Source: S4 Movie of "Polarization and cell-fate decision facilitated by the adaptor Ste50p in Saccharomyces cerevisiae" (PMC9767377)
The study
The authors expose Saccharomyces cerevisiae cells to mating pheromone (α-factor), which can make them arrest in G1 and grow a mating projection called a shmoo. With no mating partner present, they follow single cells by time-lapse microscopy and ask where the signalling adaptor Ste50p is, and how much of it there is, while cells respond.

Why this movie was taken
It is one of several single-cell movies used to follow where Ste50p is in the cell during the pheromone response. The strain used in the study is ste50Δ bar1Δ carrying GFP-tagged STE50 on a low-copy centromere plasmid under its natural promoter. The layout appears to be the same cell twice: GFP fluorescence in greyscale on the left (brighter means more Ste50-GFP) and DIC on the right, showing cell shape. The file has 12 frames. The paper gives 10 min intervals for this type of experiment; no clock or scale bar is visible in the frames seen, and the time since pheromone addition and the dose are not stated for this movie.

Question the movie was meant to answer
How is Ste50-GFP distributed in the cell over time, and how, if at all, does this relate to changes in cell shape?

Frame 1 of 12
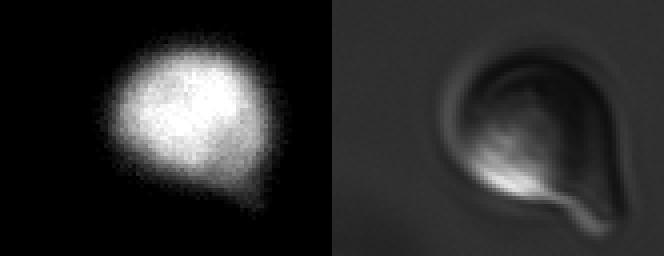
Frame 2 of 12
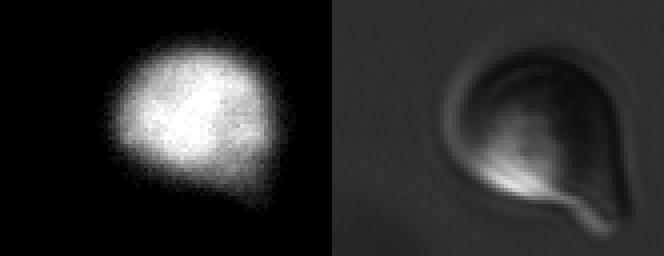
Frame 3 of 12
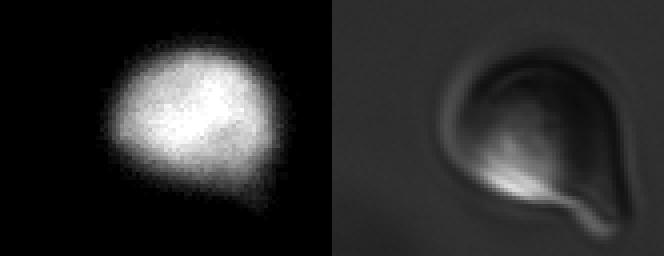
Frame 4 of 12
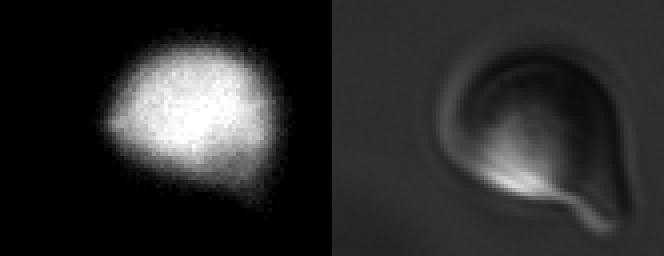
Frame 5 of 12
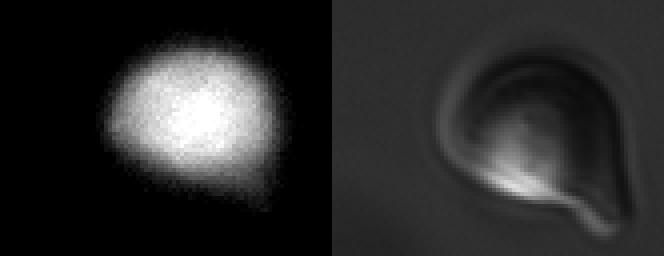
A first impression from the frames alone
The cell starts a second, nearly opposite growth site while the first projection stays in place. Frames: the pole opposite the projection moves out in small steps and changes from rounded to bluntly conical in both DIC and Ste50-GFP. It gains about 12% of body length relative to the old projection, which does not clearly lengthen. Established: pheromone-treated yeast can abandon one projection and make another, and bud-site cues can set the site when receptors are saturated. Inference: polarity has left the old site for a distal one, rather than wandering to a neighbouring site as a gradient-tracking patch might. The near-antipodal choice is the part worth explaining. It could come from a landmark cue, inhibition near the old site, or an early budding attempt after escape from arrest.

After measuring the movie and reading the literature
Hormone-treated yeast starts a second mating projection
A yeast cell kept in mating hormone, already carrying one mating projection, begins a second one about a third of the way round the cell, a late behaviour that the authors already report.

Yeast held in mating pheromone grow a projection, the shmoo, and may later make another. Here one cell begins with a narrow projection at lower right and a rounded left side. Over 12 frames the left side moves out and becomes a blunt cone.

No marker in the movie can show the cell-cycle state or where polarity proteins are, and there is no depth information. What follows is about shape.

The outgrowth is real and local. With frames aligned on the old projection, the DIC edge on the left moves from about 102 to 120 px from the body centre. The point narrows from 71 to 42 px, and the GFP outline's major axis rises 7% while its minor axis falls. Other edges wobble by several pixels, and the old side itself shifts by 5-7 px, about half of it in the first step. Rolling or swelling is therefore unlikely but not excluded. There is no neck, so a bud is unlikely too.

Two parts of the first reading need correction. Tip-to-tip distance rises 4.6%, not 12%. The new site is not nearly opposite the old one: they are 115 deg apart in the last frame.

The best explanation is a sequential second shmoo. Three of six movies examined (S4, S1, S5) contain a cell with two projections. The Ste50-GFP evidence in this movie is thin: a spot at the site is clear in only 1 of 12 frames, tip signal otherwise falls, and the already dim old projection does not dim further. That polarity has moved is inferred.

The source paper reports this behaviour. Second shmoos generally arise after 3 h, cortical Ste50p patches precede them, and Ste50p leaves the first for the second; Figs 2A-B, 3D-F and 4E show it. It cites S4 Movie for patch wandering. In gradients, cells with a badly aligned first projection also make a second (PMC2586657).

Only the angle between projections is unreported in the parts I saw. All three movie cells are oblique, but the values run from 88 to about 130 deg with method and chosen centre, and S2 has outline peaks 154-178 deg apart if its faint tail counts. A few selected cells in two dimensions cannot show a rule, and random placement away from the old site would look similar. Measuring angles in 3D in many cells, with and without Rsr1, against a chance distribution would settle it. As it stands, the finding is ordinary and already in the source paper.

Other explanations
Needed tests that cannot be run: a z-stack for roll; septin/Whi5 for a bud; Cdc42 or Bem1 for polarity; many cells with and without Rsr1 for site choice.
1. Roll or focus change, about 4%. For: 2D images, focus drift, the old side shifts 5-7 px. Against: one local cone sharpens while the old projection keeps its form; cells were held by concanavalin A under agarose.
2. A bud after escape from arrest, about 5%. For: some cells in the study replicate. Against: tapered cone, no neck in 12 frames. Not formally excluded.
3. General swelling, about 1%. For: a few other rays gain up to about 6 px. Against: minor axis falls 138 to 133 px; the gain is two to three times larger at 180-188 deg.
4. Landmark or inhibitory zone as the cause of placement: cannot be told from random choice away from the old projection.

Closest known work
Nearest: PMC9767377 (source, opened): same strain, same phenomenon, second shmoo with cortical patch and emptying of the first. Left over: only the angle between projections, not measured in the parts I saw.
PMC2586657 (opened, passages only): in alpha-factor gradients above 50 nM many cells made second projections; cells with a misaligned first projection formed a better-aligned second by 6 h. Differs: imposed gradient, no Ste50 imaging.
PMC10569529 (abstract only, a check, not opened): simulated relocation of polarity sites.
PMC3718343 (abstract only, a check, not opened): review of yeast mating polarity.

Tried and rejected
Roll, drift and swelling: registered on the old projection and measured radius against angle; unlikely as main explanation, not excluded without 3D. Near-antipodal placement: rejected for this cell. Sustained Ste50 tip patch: not found (1 of 12 frames clear; tip mean falls). Progressive emptying of the old projection: not found here (30 to 37). GFP intensity trends: not used, because of clipping. Searches on polarised-growth termination cycles and Fus3/Kss1 re-polarisation returned no closer paper.

